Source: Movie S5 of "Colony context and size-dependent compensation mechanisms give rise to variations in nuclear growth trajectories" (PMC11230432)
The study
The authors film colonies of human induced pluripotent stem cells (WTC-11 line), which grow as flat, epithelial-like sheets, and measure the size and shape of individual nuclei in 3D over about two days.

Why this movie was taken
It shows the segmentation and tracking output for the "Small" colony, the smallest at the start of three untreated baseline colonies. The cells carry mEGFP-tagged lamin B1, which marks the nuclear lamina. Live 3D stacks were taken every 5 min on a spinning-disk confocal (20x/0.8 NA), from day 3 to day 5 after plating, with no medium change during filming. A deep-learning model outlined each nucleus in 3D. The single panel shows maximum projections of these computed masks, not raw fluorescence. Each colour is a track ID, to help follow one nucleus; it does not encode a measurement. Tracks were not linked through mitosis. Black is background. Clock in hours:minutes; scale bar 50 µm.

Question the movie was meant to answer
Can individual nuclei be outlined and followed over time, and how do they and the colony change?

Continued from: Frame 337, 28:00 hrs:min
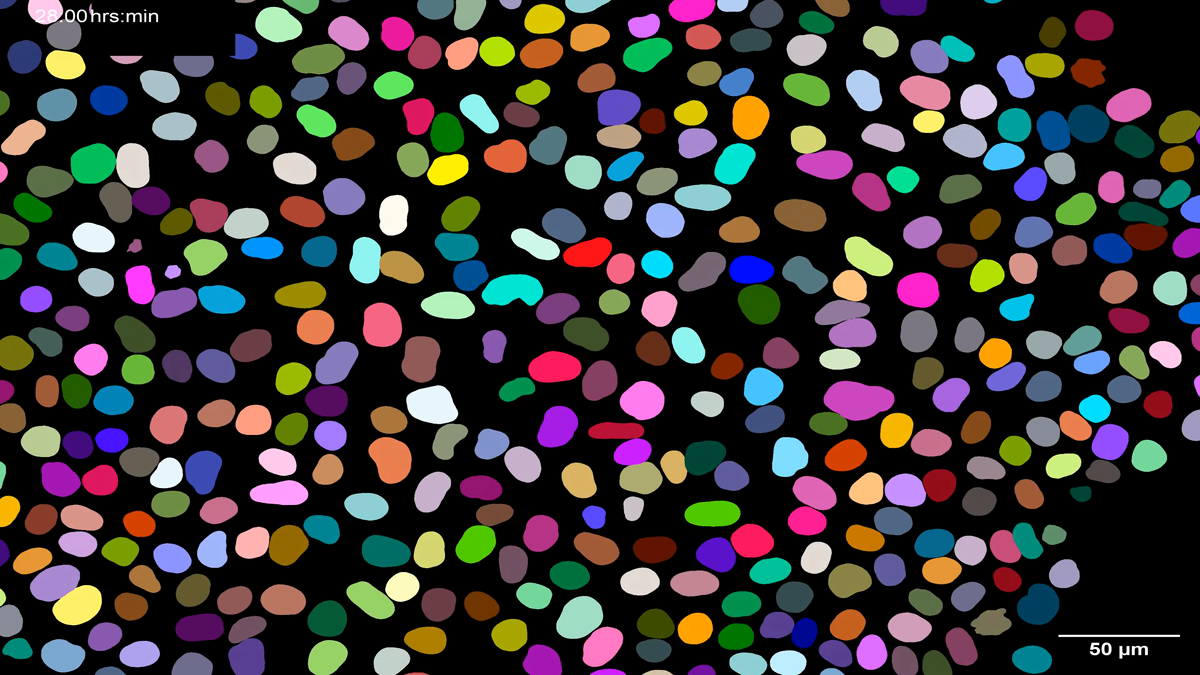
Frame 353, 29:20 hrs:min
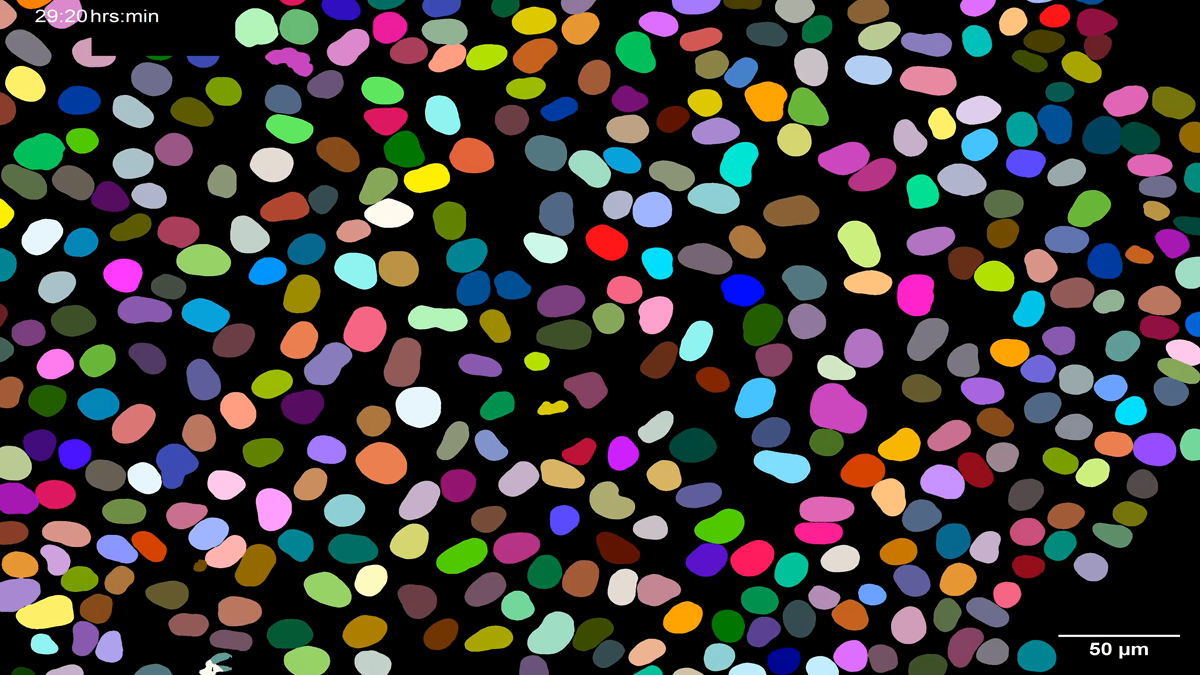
The colony keeps spreading leftward, and its previously inward-sliding lower-right rim now advances too. Left-hand nuclei move about 13–22 µm outward, central ones mostly under 10 µm, and rim nuclei around the bay 12–25 µm the other way, making it shallower, while the upper-right rim nearly stalls. Opposite sides advancing together argues for local bouts of crawling rather than simple alternation between sides.

Division continues behind the left edge. One large nucleus turns ragged at 28:15, has no mask by 28:25, and is replaced by two small nuclei about 18 µm apart by 28:55, fitting lamina dispersal and reassembly within roughly 40 minutes. Two specks present at 28:00 become smooth, persistent nuclei, favouring late mitosis over death. A bystander's mask grows a ragged tail at 28:40, then is smooth beside a new nucleus, so that raggedness was probably a merged newborn nucleus.

In the centre, several large nuclei lose their masks and a wide gap opens. Stretching contributes, but mitotic cells lacking a lamina may occupy it; two small masks, one ragged, suggest some are only now re-forming nuclei.

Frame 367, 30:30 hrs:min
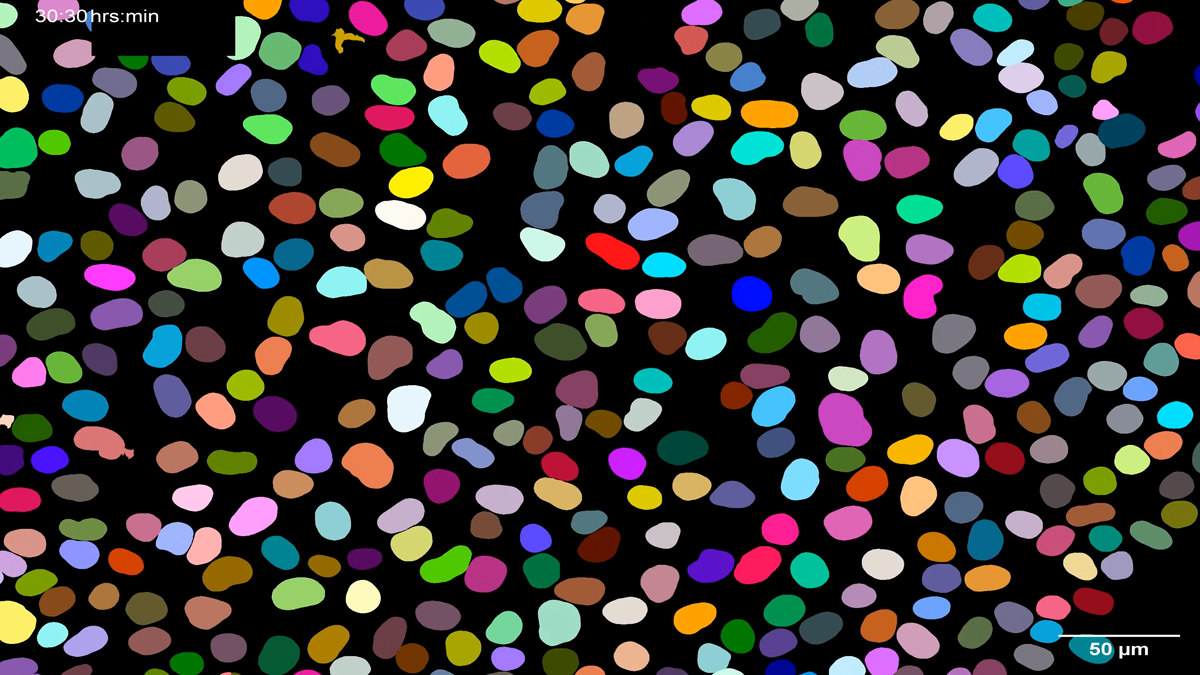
The colony now spreads about equally on both sides, after several hours in which the left mostly led. Lower-right rim nuclei advance about 11–20 µm, moving the bay's margin outward, left-hand nuclei travel about 5–17 µm the other way, and central ones only about 3–6 µm. This fits local bouts of crawling that stretch the slower middle.

Division explains much of the central gap seen at 29:20. Several small nuclei now occupy it, and the small nucleus already there enlarges from about 10 by 7 to 17 by 10 µm, consistent with early import and envelope growth, or flattening. Behind the left edge, a large nucleus loses its mask by 29:30, a fragment appears at 30:05, and two small nuclei persist from 30:20, fitting lamina dispersal and reassembly over about 50 minutes.

Fresh entries probably follow. Two left-side neighbours fragment about 15 minutes apart, as does a third, elongated nucleus nearby. All three lack distinct masks at 30:30, so mitosis is likely but daughters are not yet visible.

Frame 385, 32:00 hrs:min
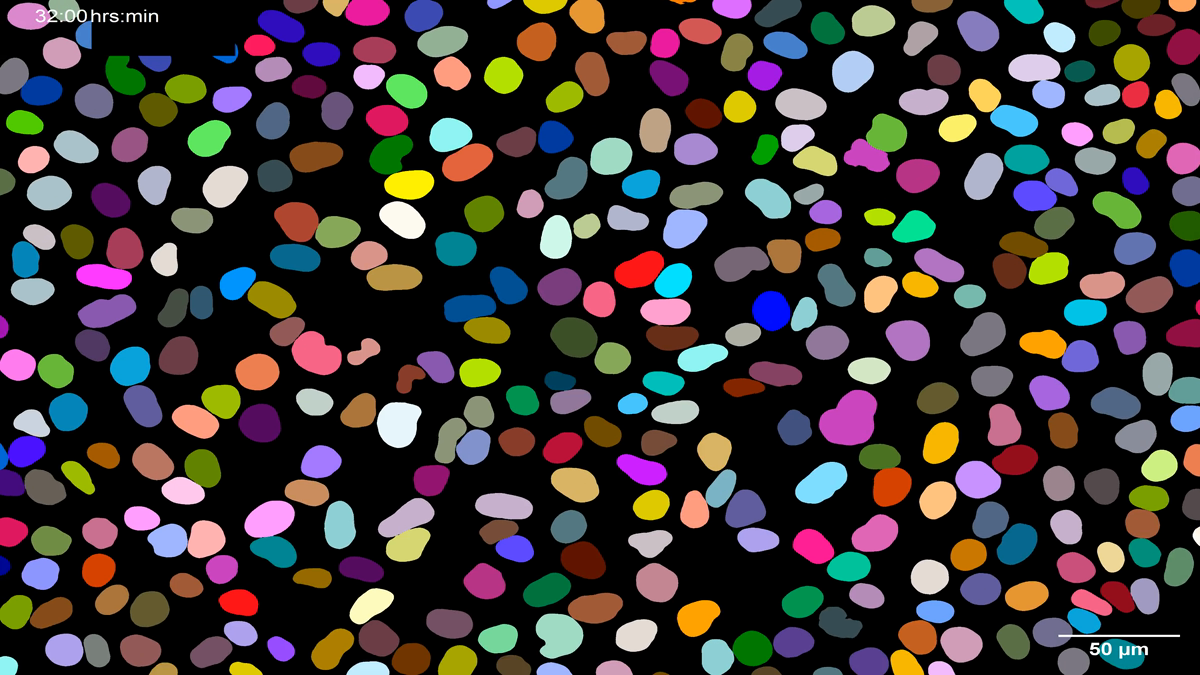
The colony's right-centre is now dividing in a tight burst while the sheet keeps spreading around it. Five large nuclei there lose their masks between 30:45 and 31:15, and each gives way to two small nuclei that appear about 15–25 µm apart in the vacated space by 32:00. One leaves a thin fragment at 30:45, no mask at 31:00 and two slivers at 31:15 that round up and persist, fitting lamina dispersal and reassembly. Another's daughter grows from about 10 by 8 to 10 by 14 µm in half an hour, consistent with early import and envelope growth. Staggered losses suggest loosely similar cycle phases, by shared ancestry or chance. Three more nuclei nearby turn ragged or vanish by 32:00, probably entering mitosis.

Right-hand nuclei advance about 10–22 µm, left-hand ones about 7–16 µm and central ones under 4 µm. Cells now fill much of the lower-right bay, mainly by moving outward. One unusually large nucleus, about 27 by 20 µm and nearly twice the area of typical nuclei entering mitosis, becomes lobed without dividing. It has been one continuous track since it appeared as a small newborn at 01:10 and has enlarged steadily for about 30 h, roughly two normal cycles. A skipped division, leaving it polyploid, is likelier than a merged mask.

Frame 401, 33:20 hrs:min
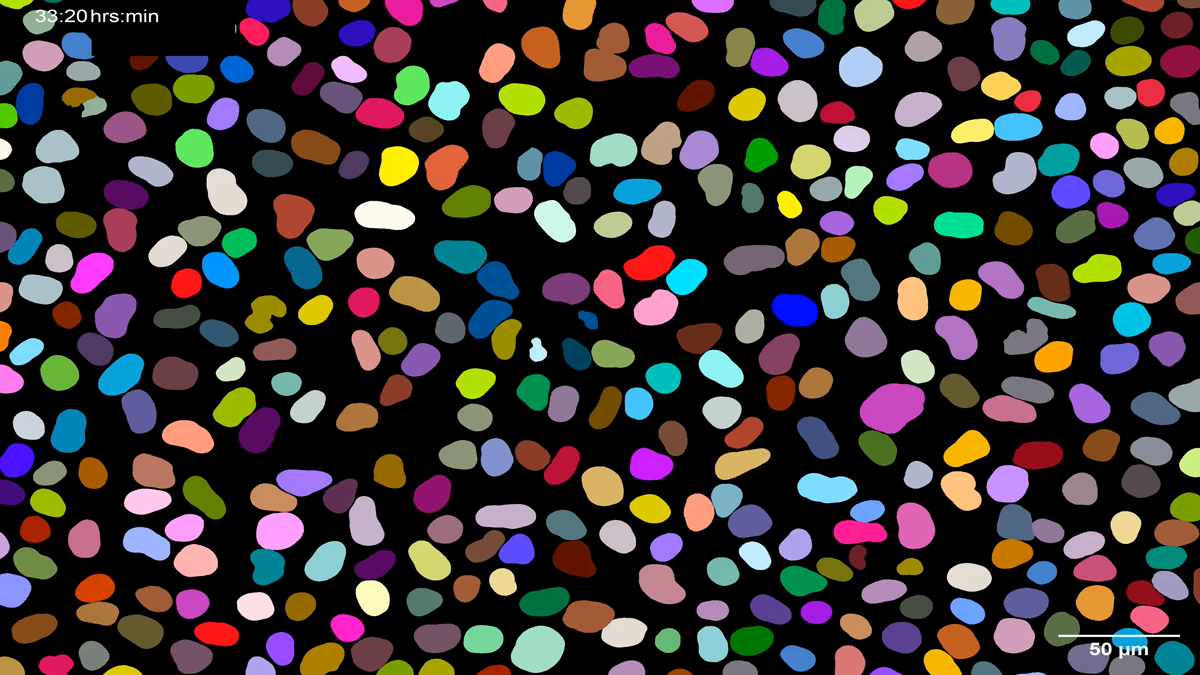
The right side of the colony keeps dividing as it spreads, and the burst there is no longer confined to the right-centre. One large nucleus loses its mask by 32:25, and two small ones appear in the vacated space by 33:05. Another, farther toward the lower right, breaks up at 32:25, is absent at 32:40 and gives way to two small nuclei by 32:55. Both pairs persist about 18–26 µm apart, fitting lamina dispersal, chromosome separation and reassembly within roughly 30–40 minutes.

Several small nuclei also replace large ones in the upper right-centre. On the left, a large nucleus has no mask from 33:05 and its neighbour vanishes by 33:20, probably entering mitosis; a right-hand nucleus has just turned ragged, its outcome unseen.

Right-hand nuclei travel about 7–20 µm outward, most left-hand ones only 4–8 µm, continuing the uneven stretching. The unusually large nucleus smooths into one oval and moves about 17 µm as a unit. Together with its long, unbroken track, this favours a single, possibly polyploid nucleus.

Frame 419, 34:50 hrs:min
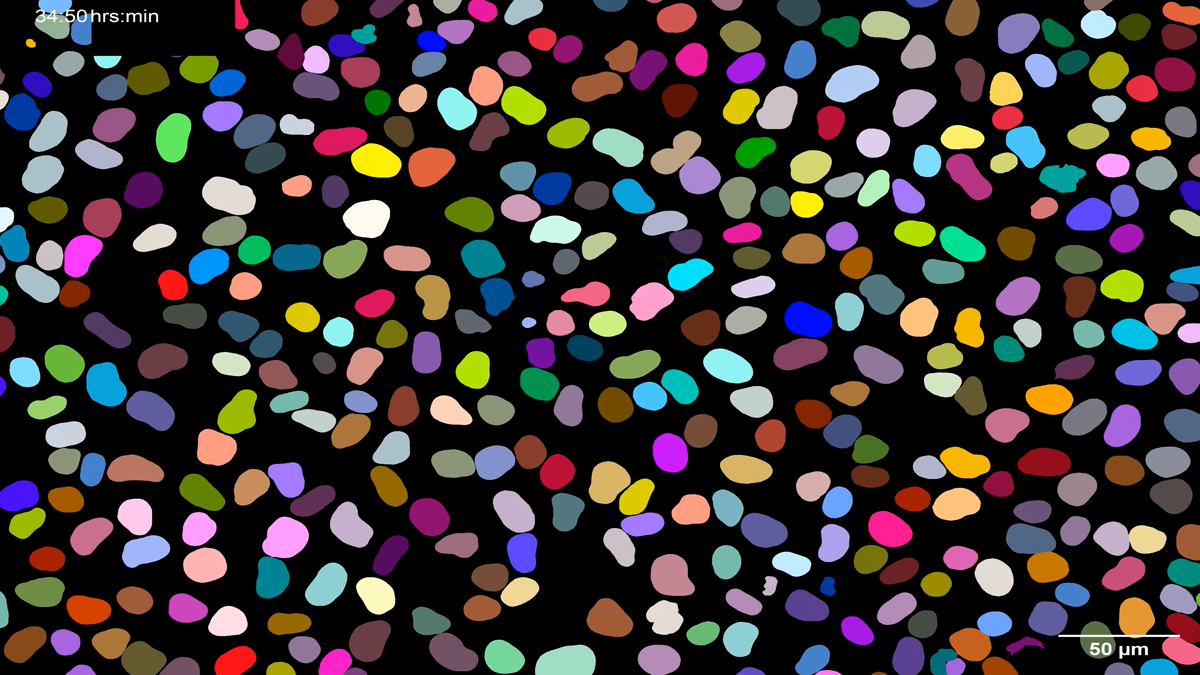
The right side of the colony is still dividing, and its unusually large nucleus has now broken down too. That nucleus stays smooth until about 33:45, becomes one ragged mask by 33:50 and is absent from 34:05. Its breakdown as a unit favours a single nucleus entering mitosis over a merged mask. No clear daughters fill its space by 34:50, longer than the 30–50 minutes typical here. The paired raw lamin recording shows a broad, diffuse lamin cloud in its place throughout, so the lamina is dispersed in a slow mitosis rather than lost to death or extrusion. Cells with extra chromosomes or centrosomes could well divide slowly, but this movie cannot test that.

Its neighbours finish normally. The nucleus left ragged at 33:20 is gone by 33:35 and yields two small, persistent nuclei by 34:05. Four other large nuclei lose their masks by 33:50 and are replaced by pairs by 34:20, fitting lamina dispersal and reassembly.

Spreading is running down on one side: many right-hand nuclei travel 6–18 µm outward or downward, whereas left-hand ones wander about 7–9 µm in mixed directions, with almost no net outward movement. In the lower centre several large nuclei vanish as a gap opens, probably fresh mitotic entries.

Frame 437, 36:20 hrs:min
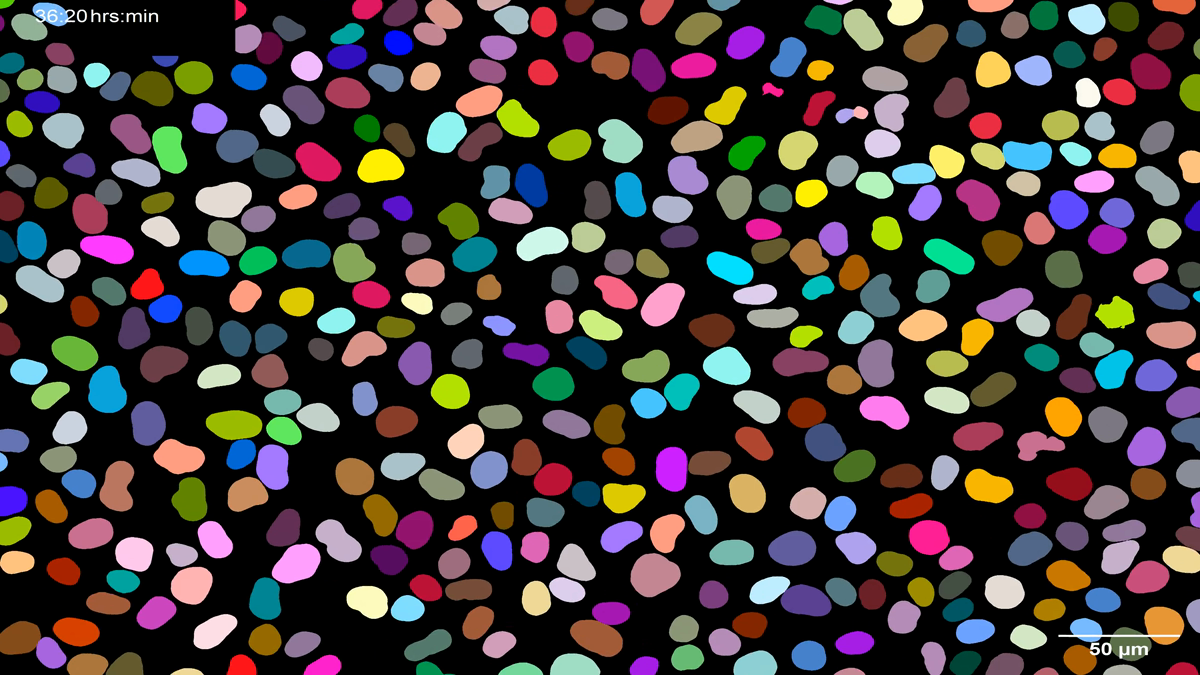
The colony has nearly stopped spreading, apart from its lower-right corner. Lower-right nuclei still shift about 9–14 µm down and outward and upper-right ones drift about 5–10 µm inward, but on the left and in the middle cells move 4–8 µm with little net direction. Drift cannot do this, so neighbours are being rearranged, probably by crawling, junctional pulling and local crowding.

Mitosis continues. The ragged upper-right nucleus is absent by 35:05, and two slivers at 35:20 become two persistent nuclei about 24 µm apart. A large central-right nucleus fragments at 35:35, has no mask at 35:50 and yields two small ones by 36:20. New nuclei also fill the lower-centre gap, supporting the suspected mitotic entries there.

In the giant nucleus's vacated space, two ragged masks emerge at 35:10–35:15 about 30 µm apart, then smooth to nearly 20 by 12 µm. In the paired raw recording the diffuse lamin cloud splits in two and condenses there, so these are its daughters. Each covers about 190–210 µm² after an hour, against about 100–135 µm² for other newborns of that age. Their size and the roughly 80-minute delay fit slow division of a polyploid cell. Two right-hand nuclei are newly ragged, their outcomes unseen.

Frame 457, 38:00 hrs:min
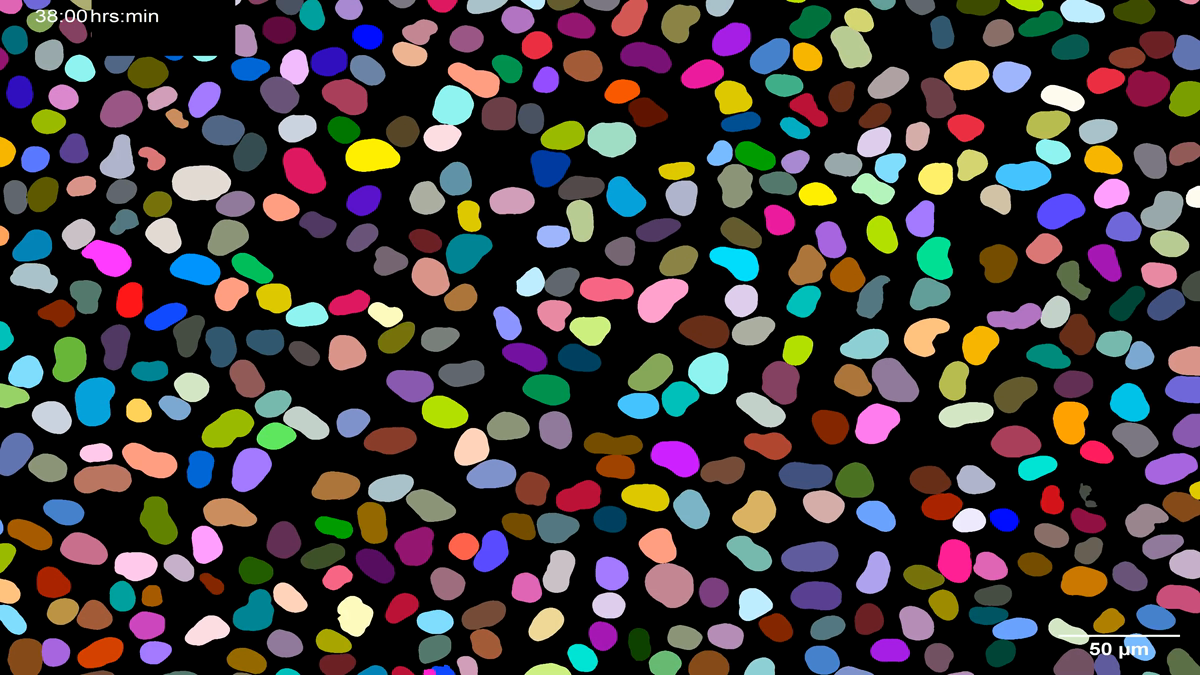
The right side is still producing new nuclei, and both ragged nuclei left open at 36:20 have divided. They lose their masks by 36:35, and each is replaced by 37:10 by two small nuclei that persist about 23–25 µm apart, fitting lamina dispersal and reassembly. A third large nucleus stays smooth until 36:55, turns ragged at 37:10, is absent at 37:25, and gives two fragments at 37:45 that become small nuclei by 38:00. Its large neighbour is now reduced to a fragment, probably a fresh mitotic entry.

An elongated right-hand nucleus turns lobed from 37:25 without breaking up, and several neighbours are notched by 38:00. Nuclear deformation, approaching mitosis or imperfect masks could explain this.

The sheet is shearing: lower-right nuclei move outward by about 10–25 µm and lower-left ones about 7 µm outward or downward, while central ones mostly move under 5 µm. Many upper-right nuclei still drift inward, and upper-left ones shift upward and slightly outward. With no shared stretch across the sheet, this looks like local rearrangement, probably through shifting crawling and junctional pull.

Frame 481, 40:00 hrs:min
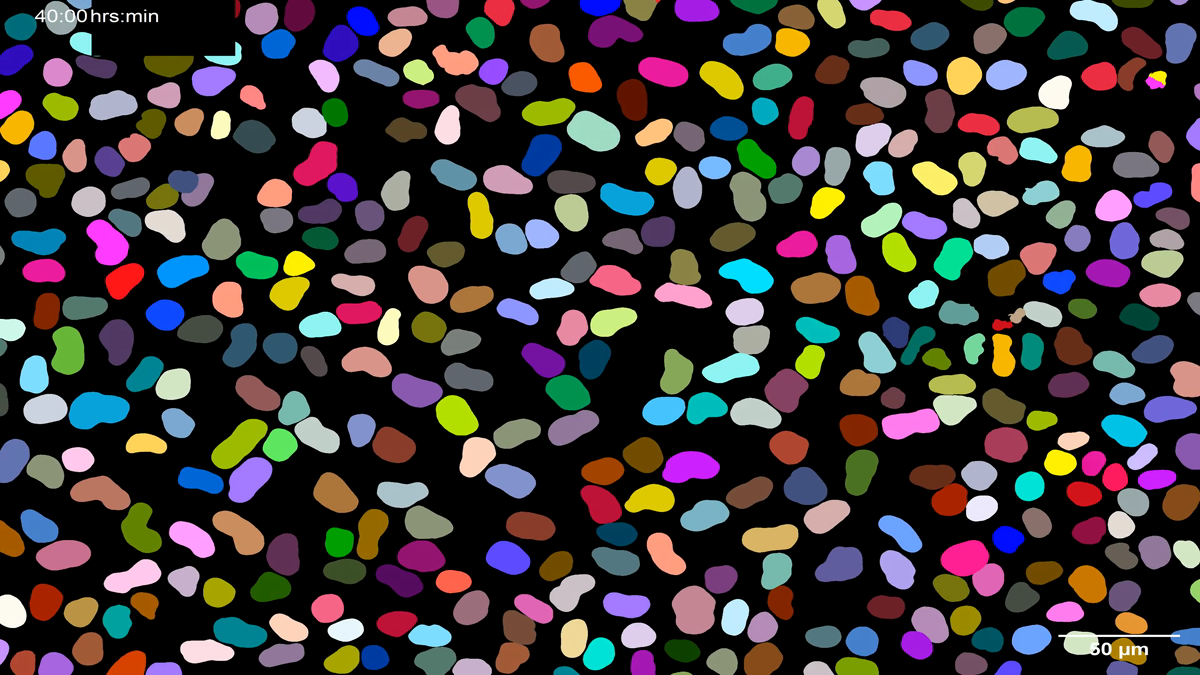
Mitosis remains concentrated on the colony's right side, where new nuclei are now crowding together. The fragment left at 38:00 yields two small nuclei about 21 µm apart by 38:40, and both persist, confirming the suspected division. A notched neighbour vanishes by 38:20 and two nuclei stand in its place by 39:00, so at least some of that notching preceded lamina dispersal. The elongated, lobed nucleus keeps its shape until 39:40, then only two fragments remain near its position. It may be entering mitosis at last, but death is not excluded.

Toward the lower right, three large nuclei lose their masks by 39:20 and about five small ones occupy the area by 40:00, probably daughters, with perhaps one not yet detectable.

The sheet is shearing: many upper-centre nuclei move 8–20 µm left or upward, while mid-to-lower central ones move about 5–14 µm right. Many far-right nuclei advance little, so arriving neighbours probably add to the crowding there.

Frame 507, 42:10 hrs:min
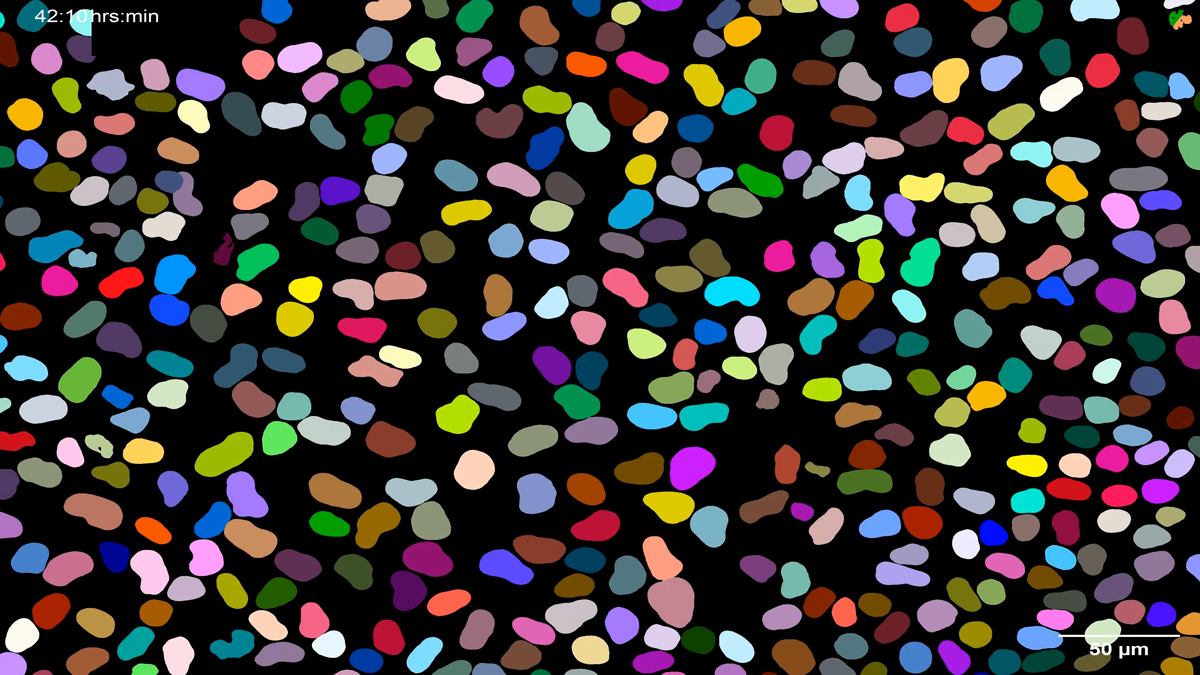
The right side of the colony keeps dividing, but it also loses the giant cell's two daughters. Four large nuclei there lose intact masks between 40:20 and 41:05. By 41:05–41:25 each gives way to two small nuclei, about 19–28 µm apart, that persist to 42:10, fitting lamina dispersal and reassembly.

The two daughters behave differently. Both are smooth at 40:30, crumple between 40:35 and 40:50, and are gone by about 41:00, leaving only brief specks and no new pairs. The paired raw recording shows their lamina collapsing into bright, angular pieces instead of a diffuse cloud, and brightfield shows dark granules collecting there. This fits death of both sisters about 5.5 h after they formed, perhaps from faulty chromosome segregation in the slow mitosis, though that cause is a guess. Neighbouring nuclei dent briefly and then smooth out, as if pulled or squeezed.

Division is also prominent on the left, where three large nuclei give way to probable daughter pairs, some still ragged, and new small nuclei appear in the centre.

Many right-centre nuclei now move about 7–11 µm downward and slightly inward, ending the earlier rightward push, while the middle shifts mostly under 7 µm. Packing on the right hardly changes, and the dark gaps may hold unseen mitotic cells.

